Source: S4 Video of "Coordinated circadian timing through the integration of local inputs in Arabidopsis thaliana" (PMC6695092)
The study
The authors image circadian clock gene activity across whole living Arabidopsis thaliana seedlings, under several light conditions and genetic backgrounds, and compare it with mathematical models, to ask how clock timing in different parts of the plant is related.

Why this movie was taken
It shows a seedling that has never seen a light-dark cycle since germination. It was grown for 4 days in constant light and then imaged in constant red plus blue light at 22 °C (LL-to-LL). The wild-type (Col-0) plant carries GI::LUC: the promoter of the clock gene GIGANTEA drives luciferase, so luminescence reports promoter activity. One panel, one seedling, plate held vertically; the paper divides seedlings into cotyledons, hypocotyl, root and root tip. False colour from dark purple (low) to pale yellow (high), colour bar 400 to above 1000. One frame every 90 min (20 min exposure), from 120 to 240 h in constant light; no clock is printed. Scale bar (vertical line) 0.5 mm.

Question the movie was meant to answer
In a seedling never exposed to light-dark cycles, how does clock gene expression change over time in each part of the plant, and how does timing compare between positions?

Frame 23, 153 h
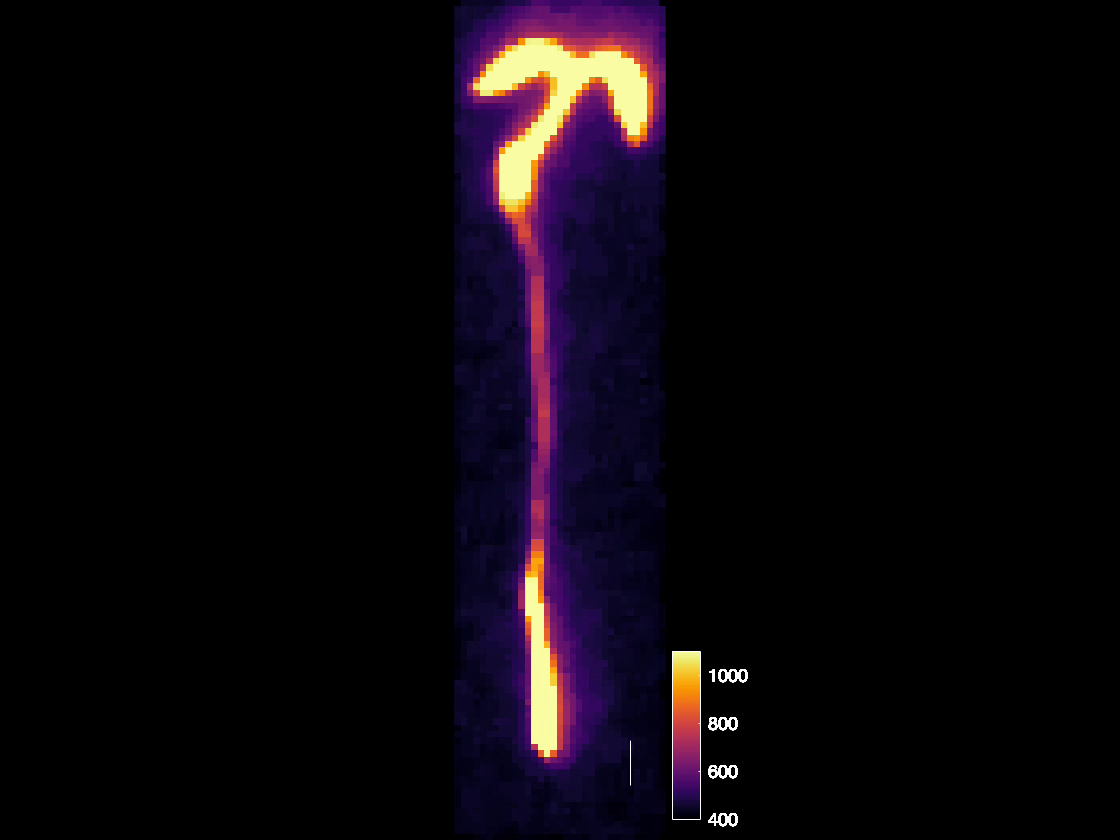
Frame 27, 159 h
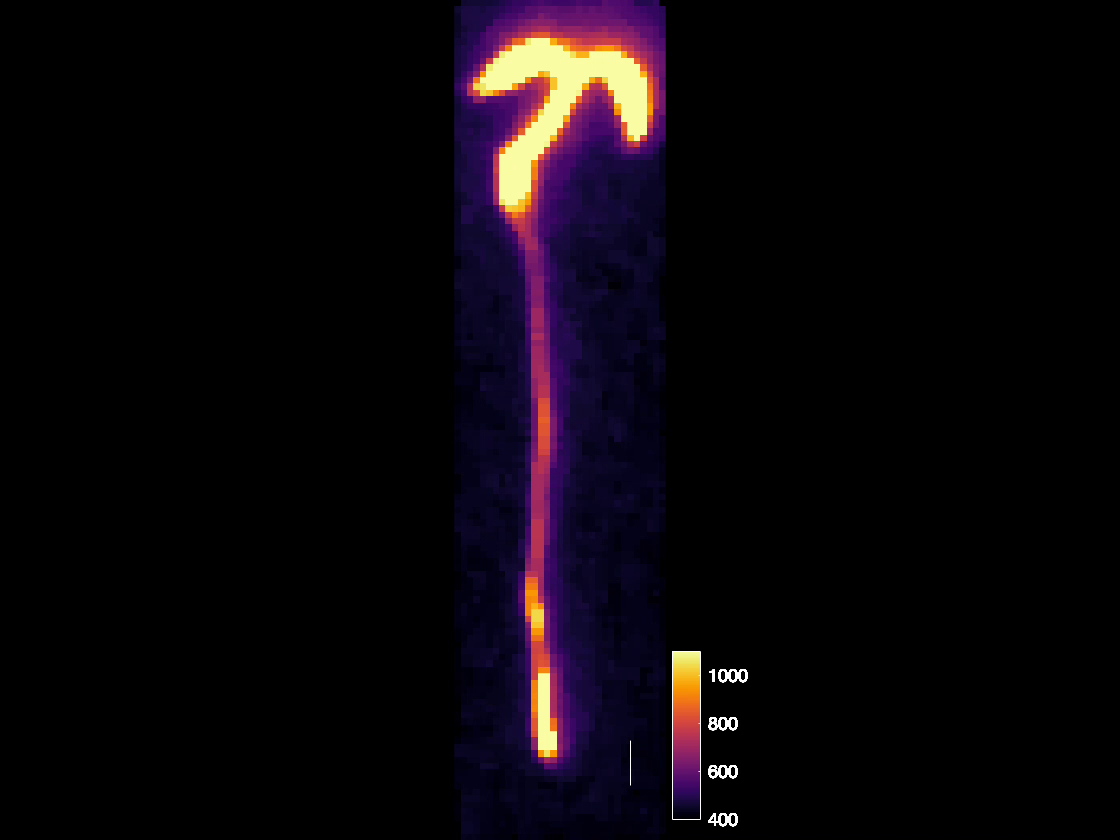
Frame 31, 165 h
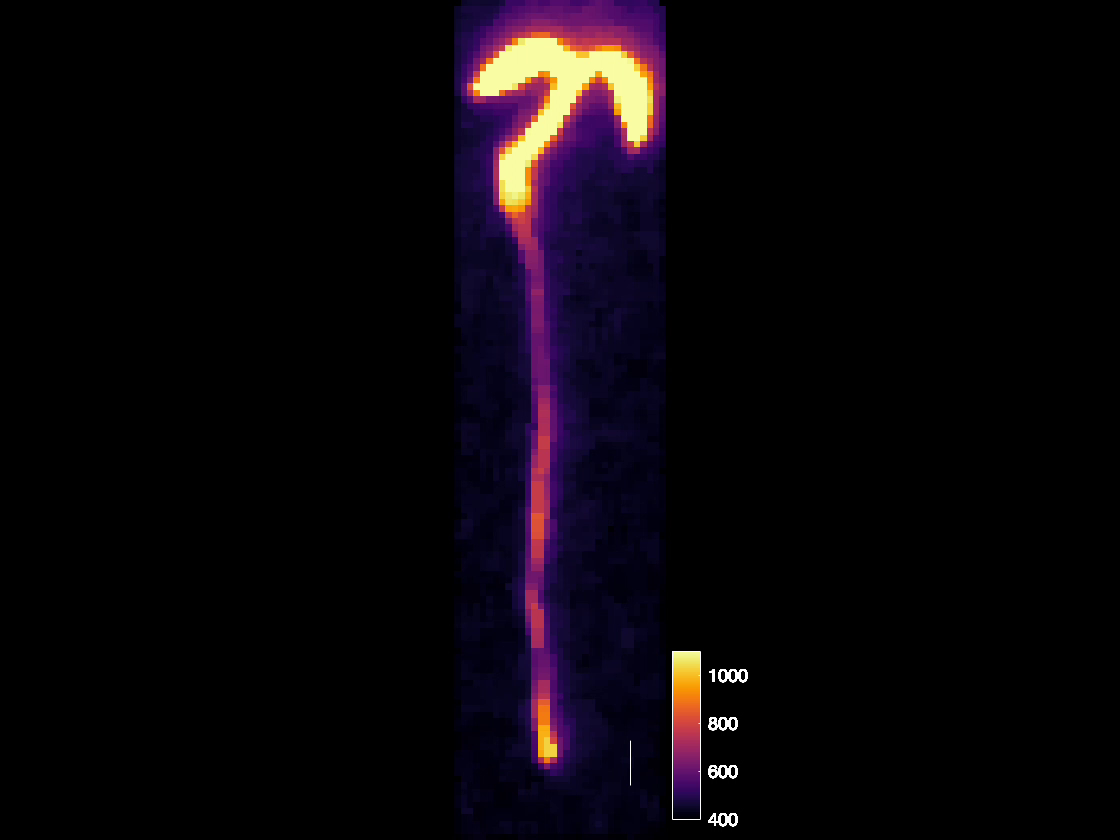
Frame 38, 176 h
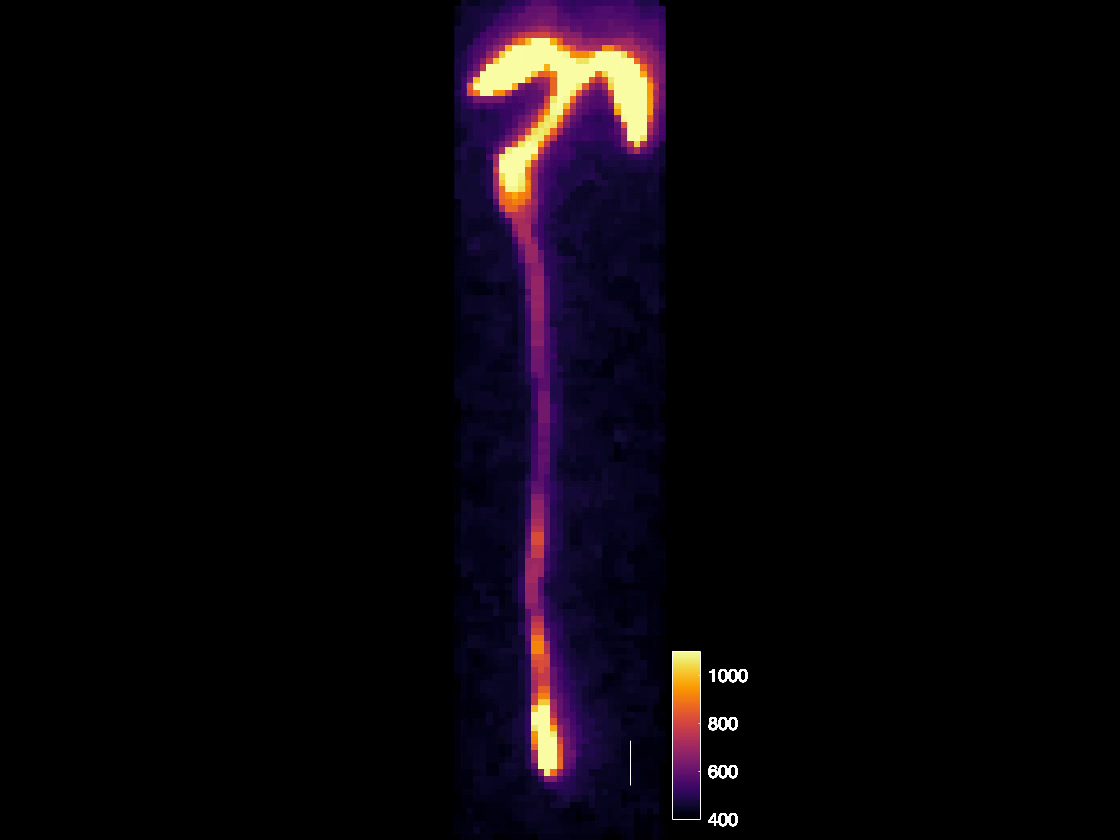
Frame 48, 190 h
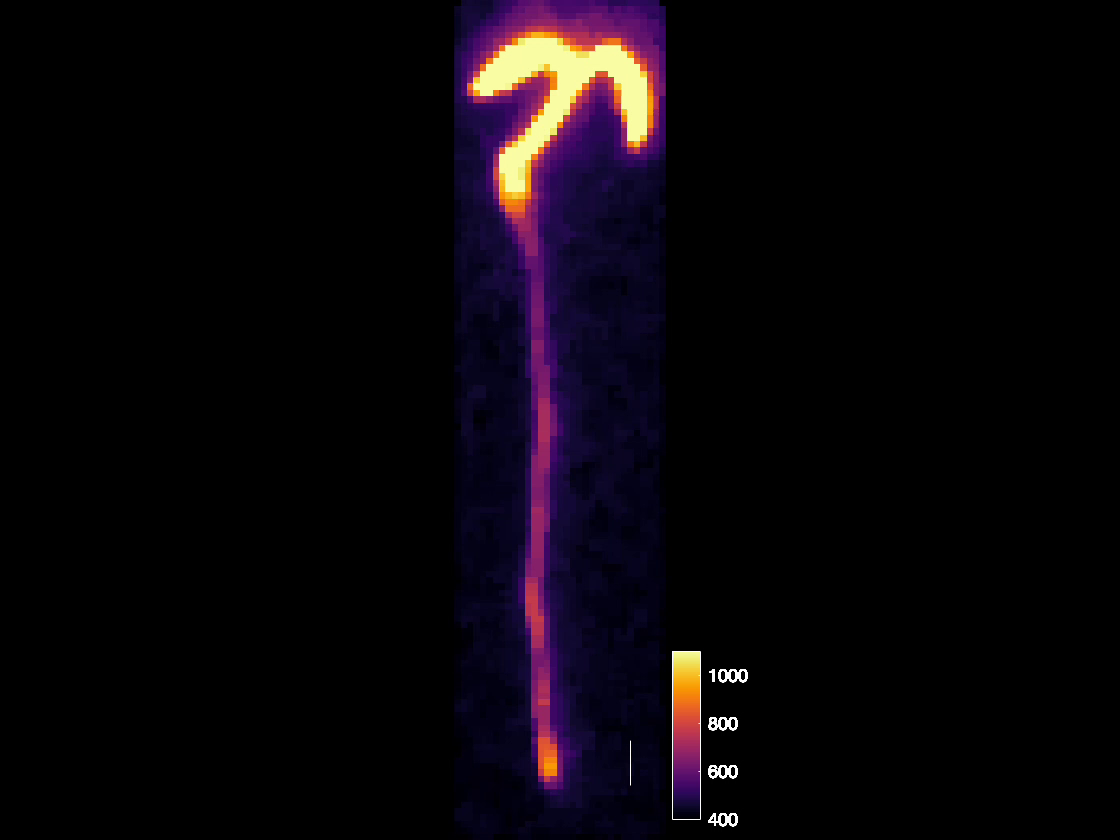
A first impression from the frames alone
The GI shutdown wave reverses direction over successive cycles while activation always runs shootward. Frames: at 156-165 h, after an early dip about 1.3 mm back, the high zone retreats toward the tip (about 0.9 mm long at 159 h, 0.15 mm at 165 h). At 184-190 h the whole stretch collapses within about 6 h, almost together. At 212-222 h the decline starts just behind the tip and sweeps shootward, so cells about 2 mm back are the last ones still raised. Activation starts at the tip in each of these cycles. The notes describe each shutdown separately but not this reversal. Inference: early on, cells near the tip may have a longer GI-high phase or a higher baseline. As the faster tip gains phase each cycle, its lead overtakes that difference and turns the shutdown around. Rising and falling limbs would then be set by different things: phase gradient for the rise, and waveform width plus phase for the fall. The main confound is that a fixed brightness threshold on a brighter tip makes any decline look tipward.

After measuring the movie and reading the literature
Root clock wave steepens; no separate shutdown reversal
In one plant that never saw day and night, the clock gene in the lower root switched on and off almost at once along its length in one cycle and then earlier and earlier toward the tip in later cycles, so the apparent turn-around of its shutdown at 156-165 h is mostly a display effect of an over-bright tip on top of a wave the authors already plotted.

The first reader saw GI shutdown in the lower root move toward the tip at 156-165 h, collapse together at 184-190 h, and move toward the shoot at 212-222 h, while activation always began at the tip, and proposed that the two limbs are set by different things.

What goes against my answer comes first. The first recorded fall, near 132 h, really is later toward the tip, by about 3 h/mm, even in an unclipped signal. Its rise was not filmed, the tip was growing quickly, and it is one event in one seedling. In the cut-root movie falls steepen over cycles while rises do not. So a strict rule that the two limbs always turn together is not shown.

By eye the description is fair, but the tip is displayed above the top of the colour scale. I timed each position against its own minimum and maximum in the halo beside the root, which is unclipped in this movie, and checked with planted slopes that this halo recovers the truth to about 0.4 h/mm. The tipward retreat at 156-165 h then disappears: the fall is nearly synchronous, -0.7 h/mm, apart from a real 1-2 h early dip about 1.2 mm back. The next falls lead at the tip by 3.5 and 5.8 h/mm, so the 'collapse together' already runs shootward by about 4 h.

Activation does the same: -0.3, -2.8, -5.3 h/mm. In 3 of 3 cycles where both limbs were recorded, they match to within about 1 h/mm, and troughs follow. There is no longer GI-high phase near the tip outside clipped data. A synthetic synchronous root with a brighter, clipped tip gives late tip shutdown and early tip activation, the reported asymmetry, though with realistic blur it explains only part of its size.

Both limbs steepen in 3 of 5 free-running seedlings (this one, LD-to-LL, constant dark) and not in the one kept in light-dark cycles. phyB is partial and noisy.

The reader's idea that the tip gains phase each cycle fits: peak intervals average 27 h near the tip and 30 h farther back. That this, with coupling, causes the wave is the paper's model and is untested here; a tipless root still shows a shootward wave.

The source paper reports the shorter root-tip period and the wave from the tip upward, describes growing differences in LD-to-LL and zigzags in LL-to-LL, and plots the progressive lean in Fig 5E and several S11 panels. Verdict: a real, already published steepening; the separate reversal within the stated frames is mostly saturation.

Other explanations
(1) Rise and fall set separately, with a longer GI-high phase near the tip early on: about 7%. For: the 132 h tipward fall; S3, where the falls steepen and the rises do not; in S1 the wide-sum falls (-0.8 at 73 h) are flatter than the rises before them (-2.5 at 61 h). Against: in this seedling the halo gives no longer high phase toward the tip (at ~153 h it is 12.0 h at row 590 and 10.1 h at row 690), and the 13-14 h width at the tip is confined to the clipped wide sum.
(2) Pure display artefact with no slope change: about 2%. Against: the unclipped halo and troughs change slope and S2 does not.
(3) Growth moving cells through fixed rows: may contribute to the 132 h cycle (tip advances about 1.1 mm, mostly before 190 h). The tip-following frame gives the same change from cycle 2 on. About 3% for the whole pattern.
(4) The 132 h tipward fall is a remnant of the starting, unentrained phase pattern: compatible with (not exclusive of) the main explanation; n = 1, not separable here from growth.

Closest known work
PMC6695092 (source; opened): same tip-to-shoot wave, shorter root-tip period than root, phase differences growing with time, LL-to-LL zigzag. Left as new: only the separate timing of rise and fall, which adds no separate behaviour.
PMC5988422 (Gould 2018; opened by passages): two waves, one down and one up the root, reproduced by a model with measured period differences and coupling; separate limb timing not found in the passages read.
PMC9516738 (2022 review; opened by passages): such waves from timing differences plus local coupling; faster rhythms in the root tip.
Other search hits were seen only as abstracts.

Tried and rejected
Fixed threshold and core maximum (saturated). Half-height width as a sign of a longer high phase at the tip (only in the clipped wide sum). Tip-following frame (same answer from cycle 2 on). A first bootstrap run used the wrong image column and was discarded; a check replaces it. Corrected from my first draft: the simulated clipping bias is 3-6 h, not 3-8 h; near-tip peak intervals average 27 h (single intervals 24-29 h). S1 halo troughs do not steepen steadily (-1.7, -2.1, -1.1). S2 control: halo troughs and early wide/core falls are positive (up to about +3.4 h/mm), which again shows the saturation bias, but no shootward trend. S6 fits are noisy. S7 and S8 not opened (limit of five).

